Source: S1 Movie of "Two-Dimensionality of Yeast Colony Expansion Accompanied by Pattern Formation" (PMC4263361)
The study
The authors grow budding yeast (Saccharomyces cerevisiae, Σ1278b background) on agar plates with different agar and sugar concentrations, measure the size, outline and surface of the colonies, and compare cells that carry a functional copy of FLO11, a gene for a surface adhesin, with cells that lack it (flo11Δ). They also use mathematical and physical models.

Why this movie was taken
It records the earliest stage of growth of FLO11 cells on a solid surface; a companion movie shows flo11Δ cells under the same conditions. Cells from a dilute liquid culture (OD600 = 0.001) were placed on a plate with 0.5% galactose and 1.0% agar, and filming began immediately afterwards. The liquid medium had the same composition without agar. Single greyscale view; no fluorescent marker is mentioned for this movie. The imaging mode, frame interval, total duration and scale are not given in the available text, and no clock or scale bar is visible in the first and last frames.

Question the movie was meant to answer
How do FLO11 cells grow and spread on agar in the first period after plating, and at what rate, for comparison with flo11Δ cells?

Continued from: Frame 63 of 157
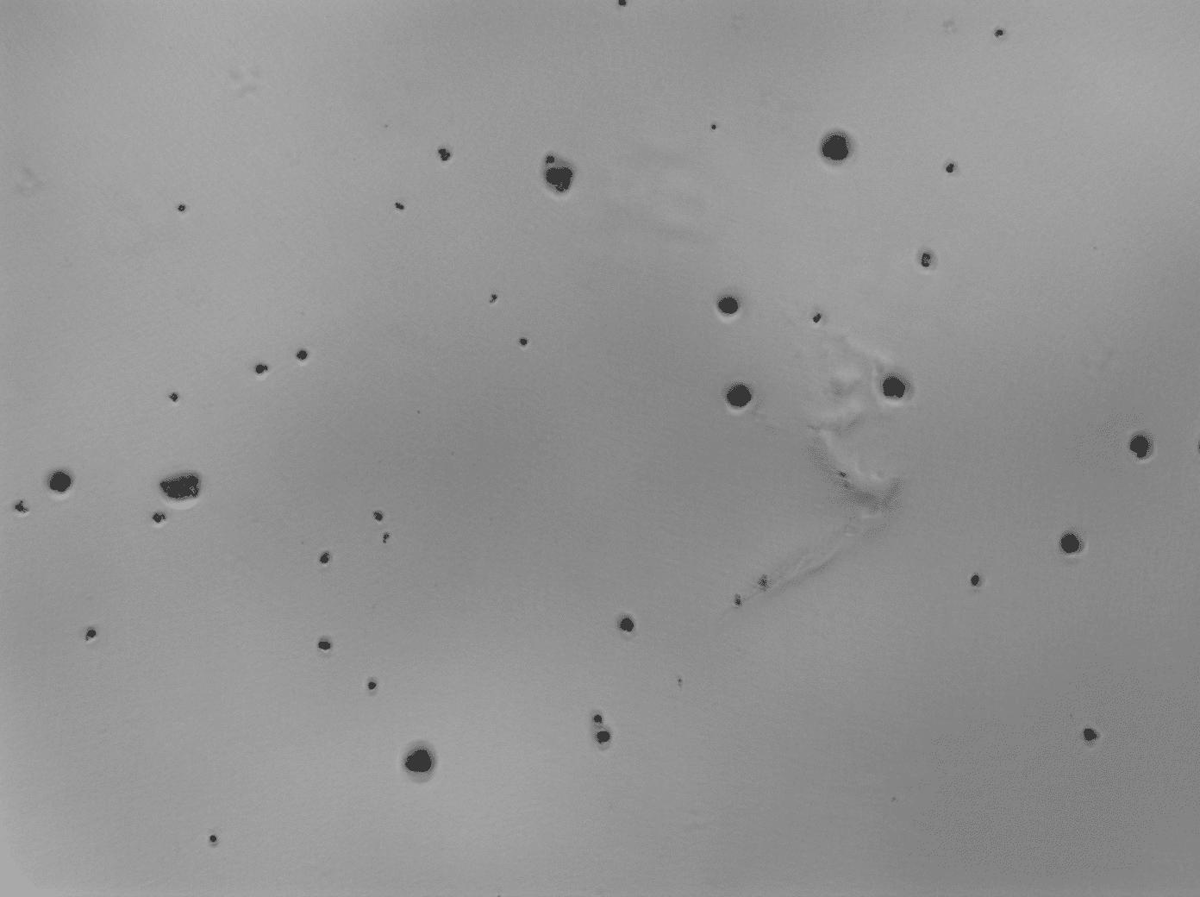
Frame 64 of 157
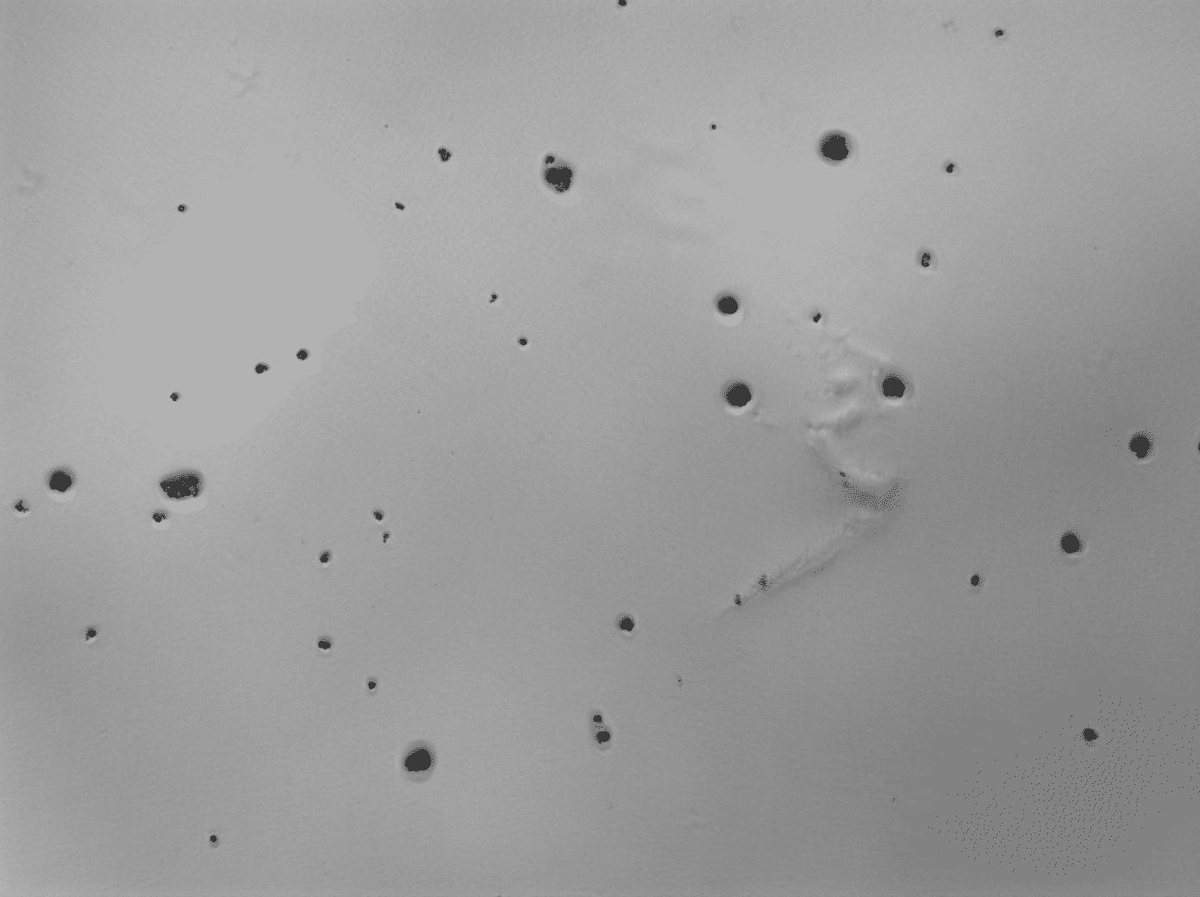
The yeast show no resolvable growth over this single frame step, as expected: at the earlier pace a group should widen by less than 2 percent. Every group and speck keeps its place, including the paired specks and the satellite beside the upper clump, and no new body appears on the open agar. Daughters therefore still seem to stay where they are born.

The smooth pale area that appears among the small groups on the left is probably brightness clipping, not a spreading film of cells or liquid, because the groups inside it neither move nor change shape.

The same brightening makes the elongated clump and the tip of the upper clump look speckled again. This weakens my last suggestion that daughters were filling the elongated clump's gaps; that evenness was probably mostly contrast. The new notch on the group beside the gel scar is also not clearly retained, so I would not count it as budding.

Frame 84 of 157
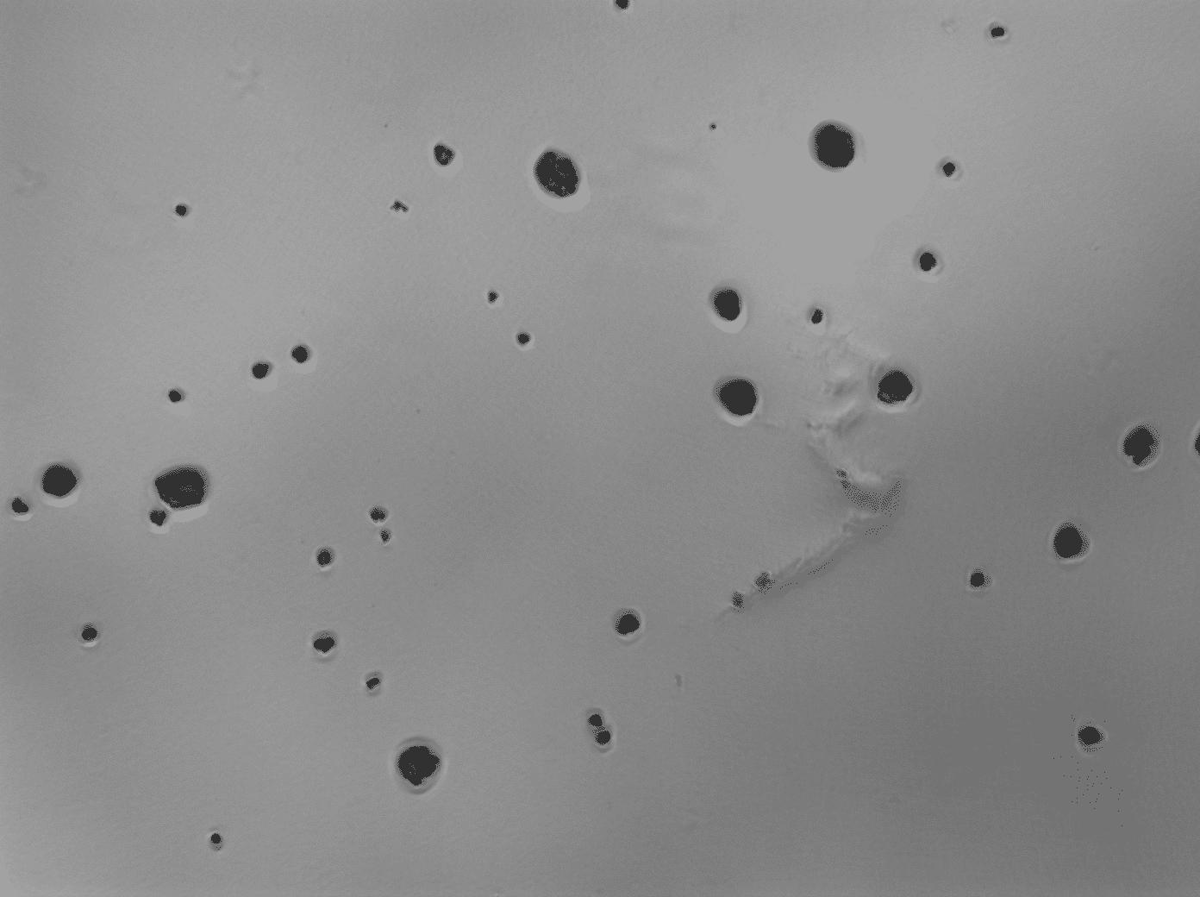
The yeast are still dividing in place at about the earlier pace. Most of the larger groups widen by roughly 1.3 to 1.5 times over twenty frames, close to another doubling of area. The gain is gradual, so exponential growth continues with no sign that galactose is limiting. Many small founders have enlarged too, and so have two spots lodged at the lower end of the gel scar, about doubling their area, so these are probably yeast. The speck above the middle of the field has not, so it may be dead, dormant or debris.

Neighbouring cells are also merging into shared colonies. The upper clump absorbs its small satellite about midway and becomes a nearly smooth oval. The elongated clump thickens more across its short axis than along its length, so daughters do seem to be filling its outline, even if its earlier evenness was mostly contrast. Its lower satellite is now almost touching. The lowest large group stays ragged, probably from uneven budding at its rim.

The haloes widen with the groups, probably a growing water meniscus or sloping colony edge. No cells visibly leave.

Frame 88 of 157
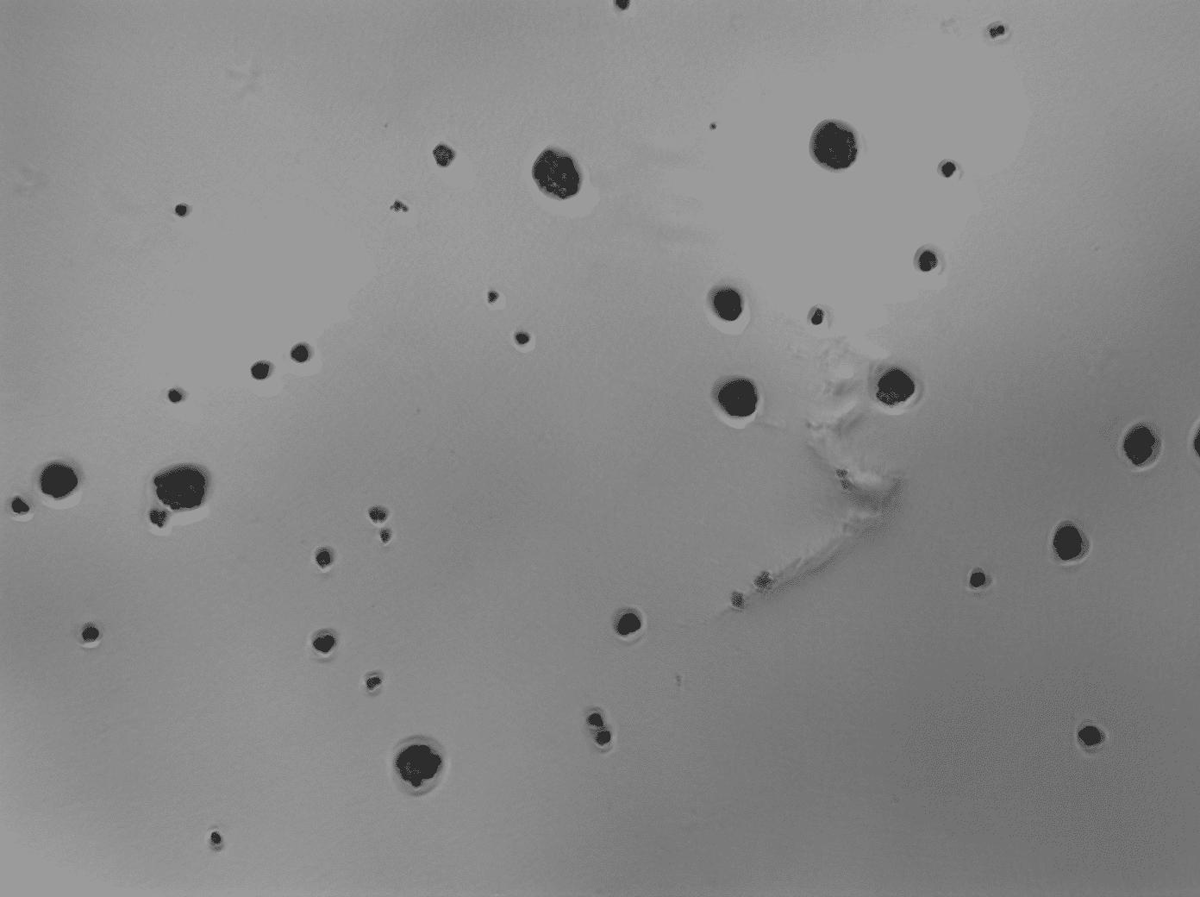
The yeast keep dividing in place at the earlier pace, which predicts only about 7 percent more width in four frames. The largest groups, including the upper clump and the lowest ragged group, widen by roughly that much. This is close to the measurement limit for any one group, so it fits continued growth on galactose without giving a new rate. The small founders, taken together, gain a similar or slightly larger fraction, so they are dividing as well; the speck above the middle of the field still shows no growth.

The lower satellite of the elongated clump stays at its edge, with at most a narrow gap left, so the two are probably about to share a border as their daughters push outward. The far-right group looks fuller around its notch, but that notch has misled me before and needs to persist.

The pale speckles that appear abruptly inside the large upper-right group follow a brightness change, so they do not show cells separating. No cells visibly leave, and no new group appears on the open agar.

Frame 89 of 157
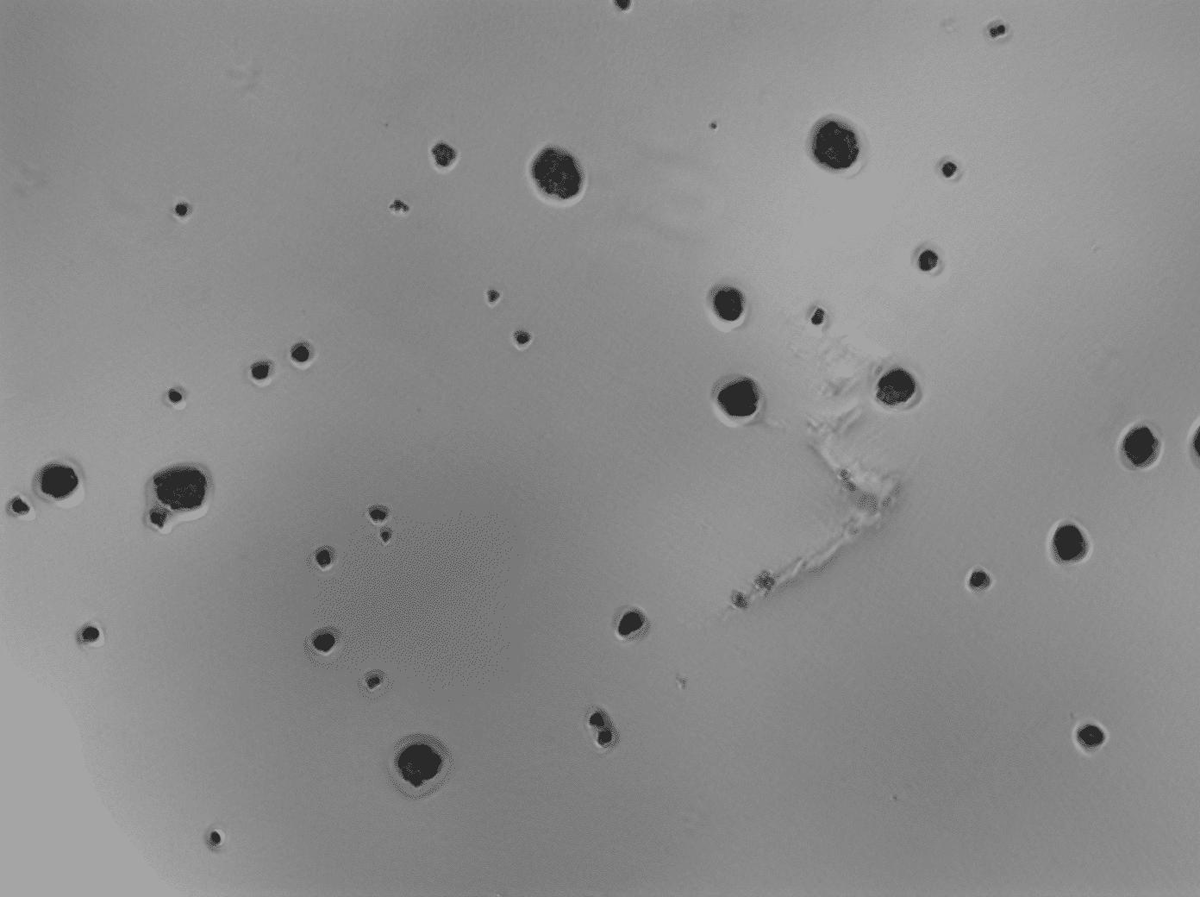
The yeast show no growth that can be resolved over this single step, as expected: at the earlier pace a group should widen by less than 2 percent. Daughters probably keep accumulating beside their mothers, since the groups hold their places apart from tiny shifts and no cells visibly leave.

Haloes sharpen around nearly every group at once, together with the background, so focus or lighting probably changed rather than the cells. That makes halo width a poor measure of growth, and weakens my earlier suggestion that widening haloes trace a growing meniscus or sloping colony edge.

The sharper view does show one halo wrapping both the elongated clump and its lower satellite. They may share a water film, whose surface tension could help draw them together, but their dark bodies remain distinguishable and fusion is not shown. The far-right group keeps its notch, so daughters have not filled it.

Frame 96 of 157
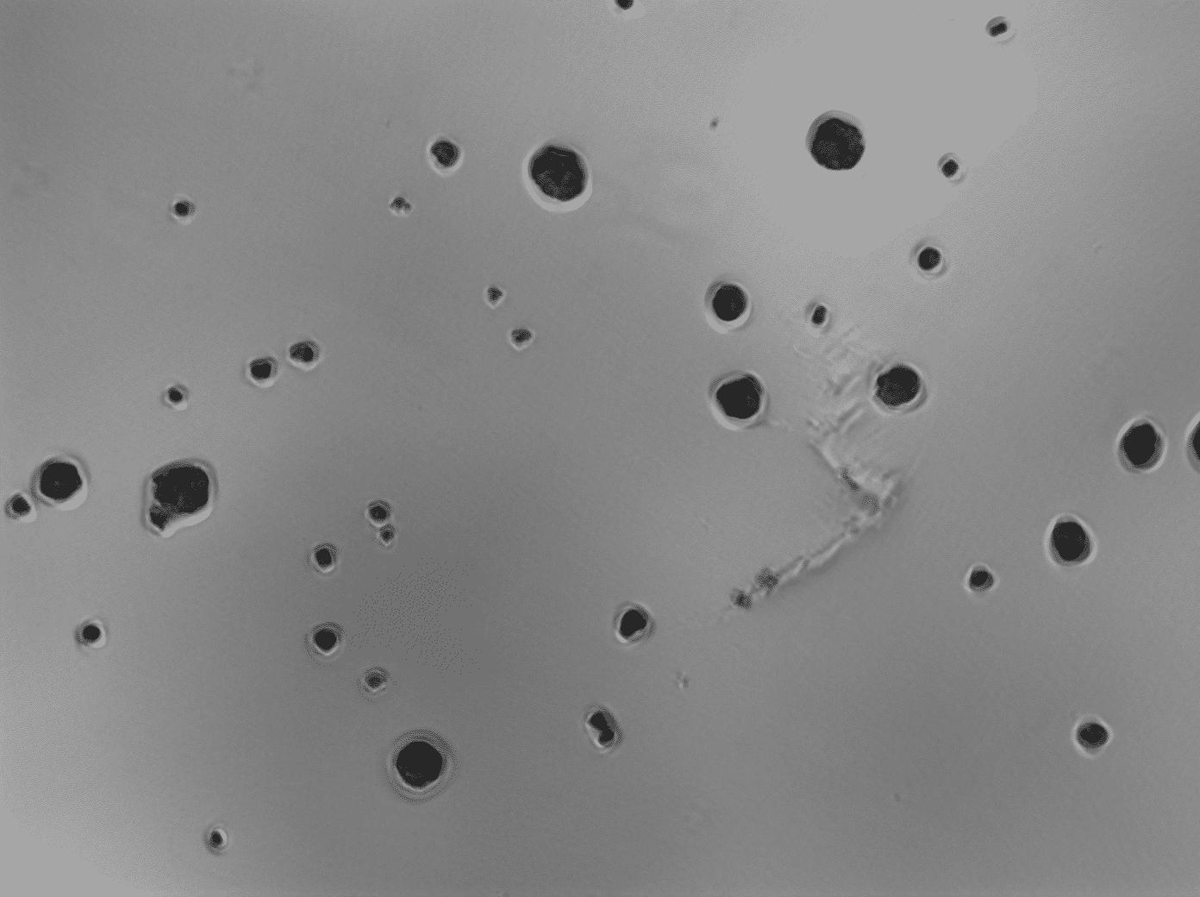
The yeast keep dividing in place at roughly the earlier pace, which predicts about 13 percent more width over seven frames. The two largest upper groups widen by nearly that much, and most small founders gain at least as large a fraction, so growth is shared across group sizes and galactose still does not appear to be limiting. The speck above the middle of the field still shows no growth.

Daughters are also closing gaps. The elongated clump and its lower satellite now touch along one side, with a pale notch remaining, so the contact I expected has begun but the two have not become one smooth colony. The paired group below the centre likewise broadens at its junction into a kidney shape. The lowest group loses its ragged lower edge and stays rounder over the last few frames, so its unevenness was temporary. Crowding by new cells probably drives this, with surface tension in the water film perhaps helping; Flo11's share remains untested. No cells visibly leave.

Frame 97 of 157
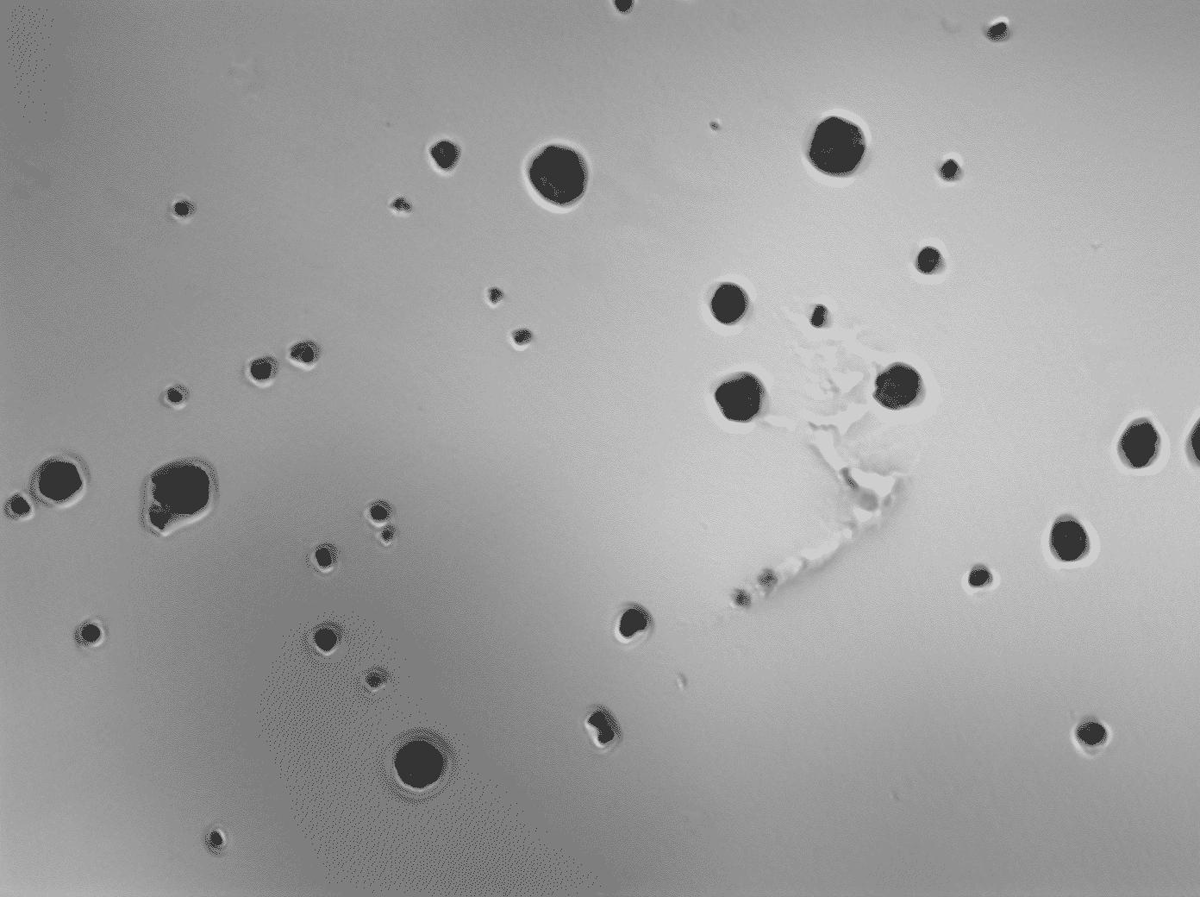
The yeast show no resolvable growth over this single step. At the earlier pace a group should widen by less than 2 percent, so steady division on galactose remains the likeliest reading. Every group keeps its neighbours, no new body appears on the open agar, and no cells visibly leave.

Contrast and haloes change abruptly across the field, including along the gel scar, so a lighting or focus shift explains the darker, smoother interiors; daughters have not suddenly packed the gaps. The tapered outlines of the groups toward the right probably share that cause, and should not be read as directional budding.

The contact between the elongated clump and its lower satellite survives this change, with its notch still open, which supports real touching without complete merging. The kidney-shaped pair also keeps a clear indentation, so its daughters have not filled the junction. The two spots at the scar's lower end, which have enlarged steadily since the film thinned, are now small clusters and are probably yeast caught in the groove.

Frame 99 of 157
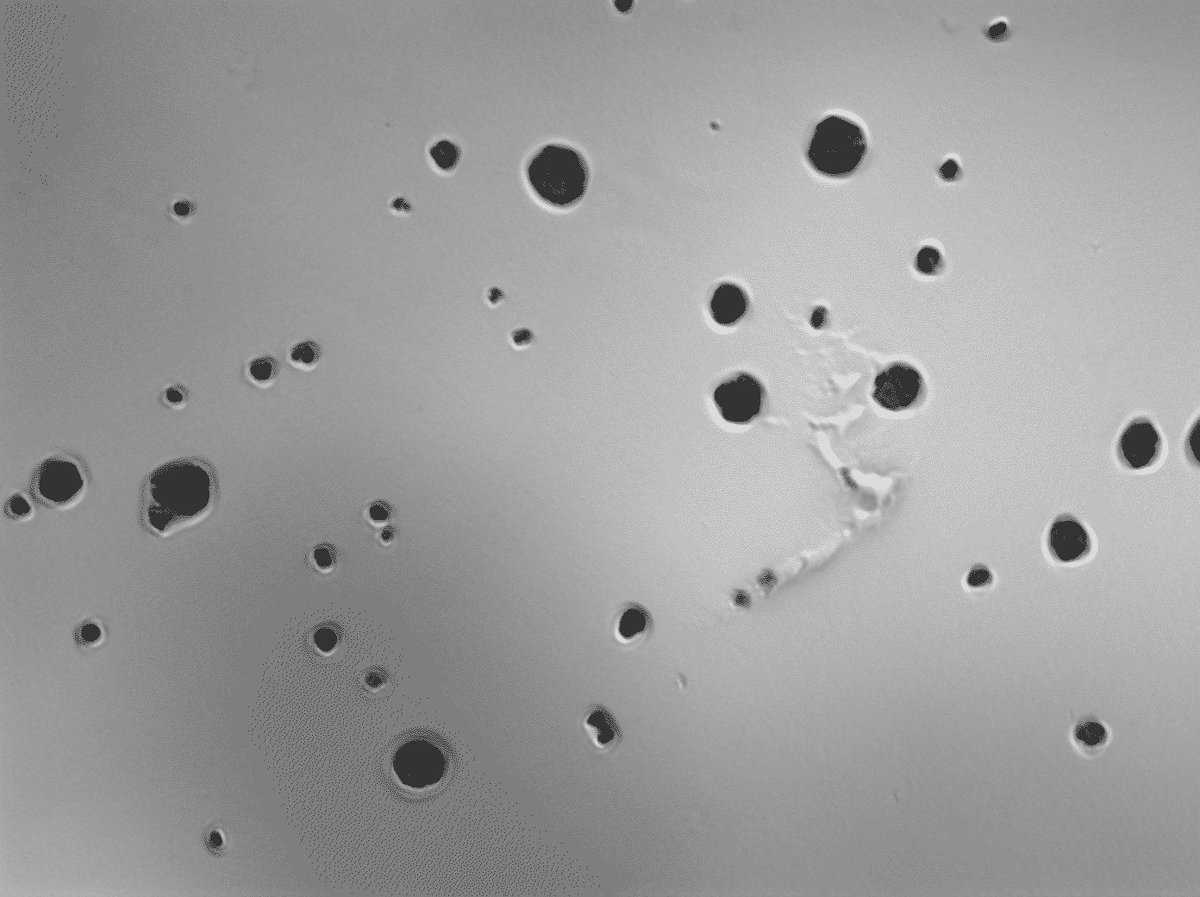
The yeast keep dividing in place. Growth over two frames should widen a group by only 3 to 4 percent, too little to measure for most of them singly, but all groups together cover about 6 percent more area, near the earlier pace. Every group keeps its place, no new body appears on the open agar and no cells visibly leave, so daughters still seem to stay beside their mothers.

A few margins look different in the latest frame: the group on the near side of the gel scar gains a shallow dent in its upper edge, and the one across the scar looks rounder. The gel scar itself sharpens at the same moment, so focus or lighting explains these changes at least as well as budding, and they must persist to count as growth.

The elongated clump and its lower satellite stay in contact with their notch open, and the kidney-shaped pair keeps its indentation, so daughters have not yet filled either gap. The yeast clusters at the scar's end change too little in two frames to add to their earlier growth.

